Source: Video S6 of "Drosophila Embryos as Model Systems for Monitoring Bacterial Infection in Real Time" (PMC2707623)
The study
The authors inject bacteria or a purified bacterial toxin into living Drosophila embryos and film the hemocytes (macrophage-like immune cells) by time-lapse confocal microscopy. The toxin, Mcf1, comes from the insect pathogen Photorhabdus.

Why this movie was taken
It is part of a dose comparison. A stage 15 embryo, otherwise wild type, was injected with purified Mcf1 at 0.1 mg/ml, half the concentration used in a companion movie (0.2 mg/ml). Hemocytes express GFP-moesin (green), which labels filamentous actin and so shows the cell's actin-rich protrusions; other tissues are not labelled. Single panel, one colour, no labels. According to the general methods, time-lapse movies were made from four optical slices taken every 120 s with a 63× objective; the interval and duration are not stated for this movie in particular, and no clock or scale bar is printed in the frames. The time between injection and the first frame is not given.

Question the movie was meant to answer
How do the shape, protrusions and position of hemocytes behave over time after this lower dose of toxin?

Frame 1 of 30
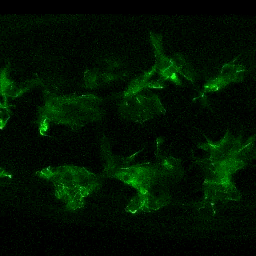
The cells being filmed are hemocytes, the embryo's macrophages, which patrol the fluid-filled space between unlabelled tissues. By stage 15 these cells have normally dispersed from the head through the body and crawl over internal surfaces, engulfing dying cells and microbes. Branched actin pushes out flat lamellae, while bundled actin stiffens filopodia and ribs within them; in these cells Rac-family GTPases are known to drive much of this protrusion. GFP-moesin binds filamentous actin, so it reports where that machinery is built. The experiment asks whether 0.1 mg/ml Mcf1, half the companion dose, disturbs this cycle of extension, retraction and crawling.

At this point the hemocytes still have elaborate, polarised actin architecture. They lie in two loose rows, several spread into broad, thin lamellae, and others extend long arms or fine spikes crossed by straight actin bundles. Actin is concentrated in compact patches, such as the one at the end of the spread cell in the close-up; this could be a local contraction, a ruffle or a phagocytic structure. None of the cells is clearly rounded up or fragmented, so gross collapse is not evident. Because the delay since injection is unknown, this is not necessarily a pre-toxin baseline, and one frame cannot show whether the protrusions are moving or already stalled.

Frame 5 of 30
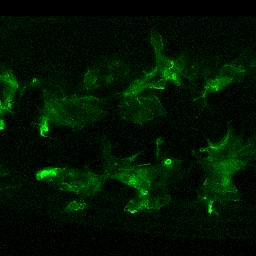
The hemocytes are still remodelling actin, but unevenly: some reorganise sharply while their neighbours hardly move. In the lower row, the broad cell nearest the edge withdraws its sheet on the side away from the other row and narrows to a spindle, leaving a small actin-containing island that could be a torn-off remnant, a separate cell it had overlapped, or a part joined by a bridge too thin to see. As the sheet shrinks, GFP-moesin gathers at the cell's opposite tip, first as a ring and then as a dense band. This suggests actin assembly around an engulfed particle or macropinosome, or cortical contraction, rather than loss of filaments. At the edge of the upper row, the partly visible cell loses the thin arm that ran toward the spread upper cell, leaving a small actin spot where the two had met.

A small, sharp ring also forms on the neighbour in the lower row, probably a phagocytic cup or vesicle. Meanwhile the arms and lamellae of the upper central cells keep nearly the same outline, with no clear net crawling. The compact patch on the spread upper cell persists too, making a transient ruffle less likely. Partial toxin action is possible, but normal turnover could look similar.

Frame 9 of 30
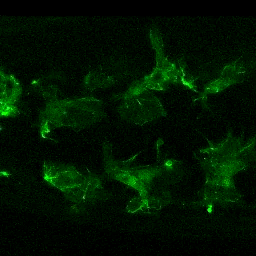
The hemocytes can still reverse a retraction, so their actin machinery is not locked in collapse at this stage. In the lower spindle-shaped cell, the dense actin cap first compacts, then breaks up over the next few frames into a fan of bundles radiating from one corner, while a thin sheet spreads back on the side away from the other row. This probably reflects a contracted cortex relaxing and its filaments being rebuilt into lamellar ribs. The small island fades as the sheet returns toward it, which makes a stable separate cell less likely and favours a connected part, though a dispersing remnant remains possible.

Other cells do the opposite or both. At the edge of the upper row, the partly visible cell loses its branched spikes, takes on a smooth, rounded outline and builds a dense actin plug at one end, probably by cortical contraction. The upper central cell, quiet before, assembles a compact actin knot that lengthens into an arm almost reaching its neighbour. The large spread cell at the far end of the lower row partly fills its concave, actin-lined edge with new lamella. The small ring persists, so a brief phagocytic cup is less likely than a longer-lived vesicle or a rounded protrusion tip. Most cell bodies stay in place: protrusion continues with little net migration.

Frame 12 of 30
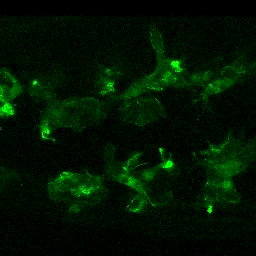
Several hemocytes now trade extended, bundled protrusions for compact actin accumulations, so the balance shifts toward retraction, though not in every cell. The upper central cell withdraws its arm first; only afterward does actin condense into a dense knot near the arm's base. That order suggests cortical contraction or ruffling with new assembly, rather than simple filament loss. In the lower row, the fan-bearing cell loses its radiating bundles and retracts that corner, while actin regroups in patches along the margin facing the upper row and within the opposite half of the cell. The small island nearby is distinct again, so its earlier fading does not settle whether it is connected to this cell.

The large lower cell loses the thin webbing between its arms, leaving narrow processes and a curled loop on the side away from the upper row. Its small ring fills in as the neighbouring stalk shortens, which fits a contracting protrusion tip, or actin covering a vesicle. The broad upper cell barely changes. Actin is clearly not frozen across the population; toxin-driven contraction is possible, but another reversible cycle remains plausible.

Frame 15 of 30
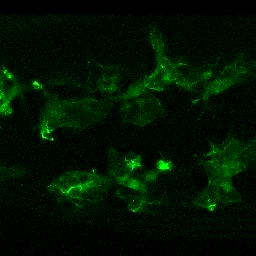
The hemocytes remain in reversible actin turnover rather than progressing together toward collapse. The upper central cell dismantles its dense knot, mostly between frames 13 and 14, and by now has fine bundles and a thin sheet extending toward its neighbour. That reversal weakens my earlier suggestion of a population-wide shift toward retraction, and favours a transient ruffle or local contraction in this cell.

In the lower row, the large cell folds its paired arms facing the upper row into a compact cluster that then bristles with short filaments, while a faint sheet fills the space beside it. This is probably a ruffle built from retracting protrusions. Its former ring and stalk become a dense actin mass, consistent with a contracted tip. The fan-bearing cell gathers its scattered patches into one long cable with thin lamella still beyond it, so the cable is probably a membrane fold or contractile arc rather than the outer edge. Cell bodies still hardly move: remodelling continues without net migration, and toxin involvement remains unresolved.

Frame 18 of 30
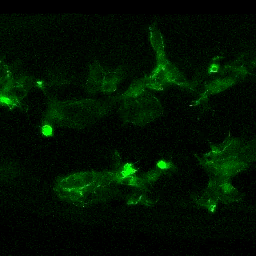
The hemocytes enter a phase of abrupt local actin condensation, in several separate cells at once. The spread upper cell keeps its hooked corner patch until it thickens and then packs into a dense ball in the last step, while its broad sheet keeps its outline but begins to dim. In that same step, the bristling cluster on the large lower cell condenses as the faint sheet beside it shrinks to a spike, and a sharp actin ring appears near the upper right cell. The ring may enclose a vesicle or be a rounded protrusion tip.

Near-simultaneous change in cells not visibly touching suggests a shared trigger, possibly toxin, though chance overlap of contractions or ruffles could look the same. It partly revives the population-wide shift I had discounted at frame 15.

The response is not uniform: the fan-bearing cell's cable thins and branches while its lamella spreads toward its neighbour. Cell bodies stay in place, and none has collapsed entirely.

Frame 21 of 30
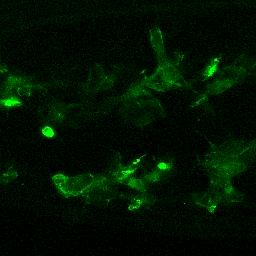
The hemocytes' near-simultaneous condensations now take different courses, which argues against a committed, population-wide collapse and weakens the shared trigger I suggested at frame 18. The large lower cell loosens its dense cluster almost at once and rebuilds the actin into a bundled spike pointing toward the upper row. Near the upper right cell, the ring instead fills and stretches into a dense streak, which fits a contracting or ruffling protrusion better than a stable vesicle.

The spread upper cell keeps its ball compact, deforming it only slightly, while the attached sheet goes on fading. That could be thinning or retraction with actin retained in a contracted tip, possibly a toxin effect, but the sheet may also have left the optical slices.

The fan-bearing cell reverses its spreading: its cable reorganises, a rounded lobe folds up at the far end, and actin thickens along the margin away from the upper row as the cell narrows, suggesting a contracting lamella. Most cell bodies stay in place.

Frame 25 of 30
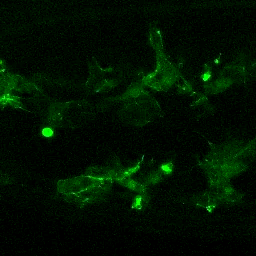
The hemocytes keep compact actin bodies at some protrusion tips while rebuilding extensions elsewhere, so persistent condensation and active protrusion coexist, even within one cell. The spread upper cell's ball becomes smoother and rounder. Its sheet stays at its faintest and only a short actin-lined edge brightens, so the sheet is still traceable, but lasting thinning or retraction remains possible. Near the upper right cell, the dense streak breaks into a compact ball and a small separate spot, probably a contracting protrusion beading or fragmenting, though a thin bridge could still join them.

In the large lower cell, a ring in the loop away from the upper row gives way to a dense plug, as happened earlier at its other tip, while its spike facing that row thickens and then sends out a fine filopodium. The fan-bearing cell loosens its thick margin and spreads outward again on that side over long bundles, and the cell at the edge of the upper row opens its dense patch into spikes. Local toxin damage remains possible, but actin assembly is not generally blocked.

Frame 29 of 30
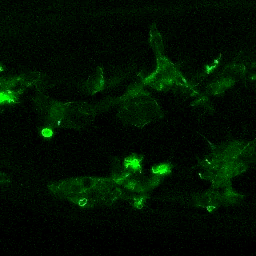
The hemocytes are still converting bundled protrusions into ruffles and vesicle-like rings, with no move toward general collapse. The large lower cell folds its spike facing the upper row into a dense knot almost at once, which then broadens into a frilled cluster; the neighbouring tip enlarges too, while the plug on the opposite side loosens into small loops. This suggests retraction followed by renewed assembly in ruffling membrane. The upper central cell briefly thickens the bundle along its arm toward its neighbour, then thins it again.

The fan-bearing cell gradually loses its long bundles but extends a tapered sheet, so losing bundles is not the same as retracting. A compact actin spot then forms at its margin away from the upper row, and its centre clears into a sharp ring without the outer size growing: perhaps a macropinosome or phagocytic cup, though no cargo is visible.

Near the upper right cell, the ball shrinks and its actin spreads into a beaded strand reaching the separate spot, favouring one continuous process over the fragmentation I considered at frame 25. The upper cell's sheet regains part of its signal, which weakens lasting retraction there. Its ball persists and now shows a dimmer centre, hinting at a cortical shell, which signal saturation may have hidden earlier. Cell bodies still barely move; the ruffles alone cannot be assigned to Mcf1, because BSA-injected hemocytes in a companion movie also remodel their protrusions.

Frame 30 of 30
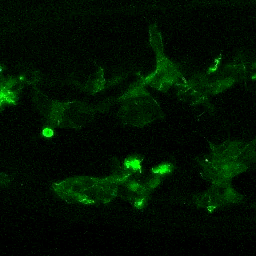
The hemocytes end the movie still turning over actin, with fast local changes and cell bodies that stay put. The fan-bearing cell loses its marginal ring within one step, leaving an irregular, elongated actin patch along the same margin, while its tapered end draws in slightly and gains an actin-lined edge. An engulfing cup could have closed or collapsed, but with no vesicle or cargo visible, a folding ruffle fits equally well, so the macropinosome I considered at frame 29 is less secure.

The large lower cell keeps its dense tips facing the upper row, but the loops on its other side condense back into a compact spot. The upper cell's ball now has a clearer dim centre, supporting a cortical actin shell, perhaps around a vesicle or a rounded tip. The cell at the edge of the upper row opens its dense patch into a frill.

Over the filmed period, this dose causes no general rounding or loss of actin assembly. In the companion movies, BSA-injected hemocytes crawl apart and replace their whole outlines, whereas cells given 0.2 mg/ml hold nearly every protrusion still. Stationary bodies with restless tips fall between these, which fits partial toxin action, although single embryos and an unknown delay since injection leave this a likely reading rather than proof.

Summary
Hemocytes move by coupling actin-driven protrusion to adhesion, contraction and retraction; GFP-moesin reports the filaments. In frame 1 they have broad lamellae, long arms and bundled spikes. Through frame 9, some cells retract and respread, and the partly visible cell at the edge of the upper row rounds its outline and builds a dense actin plug, while most bodies stay put. Between frames 9 and 18, the large lower cell loses the webbing between its arms and packs actin into dense tips, and the spread upper cell's corner patch becomes a compact ball. From frames 18 to 30 that ball persists, whereas other condensations reopen into spikes, frills or beaded strands. The ball-bearing cell's sheet dims from about frame 17, is faintest around frames 23 to 25, then partly recovers. The fan-bearing cell repeatedly rebuilds its sheet; its free end draws back a little, and by frame 30 it is a tapered, elongated cell lying against its neighbour. The upper central cell's long arm pointing away from the lower row and the large cell at the far end of the lower row keep nearly the same outline throughout. So local actin turnover continues without net crawling. At the general 120 s interval, the movie would span about 58 minutes; the 0.2 mg/ml companion, also 30 frames, is stated to last 60 minutes, which supports this.

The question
The movie answers this partly. After 0.1 mg/ml Mcf1, hemocytes barely change position (compare frames 1 and 30) and none clearly rounds up completely. Several keep their general shape, but others exchange lamellae and arms for compact actin masses, most clearly in the large lower cell and the spread upper cell (frames 9, 18 and 30). Protrusion still occurs: the large lower cell grows a spike toward the upper row by frame 25, and the fan-bearing cell remodels throughout. The companion movies place this between two extremes. At 0.2 mg/ml, hemocytes keep their bodies and nearly all protrusions in place, and the actin pattern stays almost unchanged over 30 frames (correlation 0.94, against 0.64 here). After BSA, cells crawl apart and the starting pattern is essentially lost within 16 frames. The lower dose therefore seems to stop crawling while leaving actin partly mobile, an incomplete form of the freezing seen at 0.2 mg/ml. This rests on single embryos, and the delay since injection and the BSA movie's frame interval are unknown; repeats with matched timing would be needed.

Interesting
First, the spread upper cell's actin ball lasts from frames 18 to 30 and shows a dim centre by the end, though signal saturation could have hidden it earlier. It could be a stalled phagosome or macropinosome, or a rounded protrusion tip with a cortical shell. I am confident it persists, but not of its identity. Membrane and PI(3)P markers, fluid-phase dextran and full z-stacks would distinguish these.

Second, actin turns over rapidly at some tips while cell bodies and whole arms stay still. Protrusion may be uncoupled from adhesion turnover or body contraction. BSA-injected hemocytes do not hold still in this way, so ordinary pausing is a weaker explanation, but the mechanism is not shown. Tracking with talin and myosin II reporters, with and without toxin, would test it.

Third, the large lower cell loses its webbing by about frame 12 and never clearly restores it, although its tips keep reorganising. Tips may be competing for limited actin or Rac activity; companion movies report that hemocytes expressing mutant Rac escape freezing, but nothing here reports Rac. This is speculative, since thin sheets can fade or leave focus; a membrane marker and a Rac activity sensor would help.

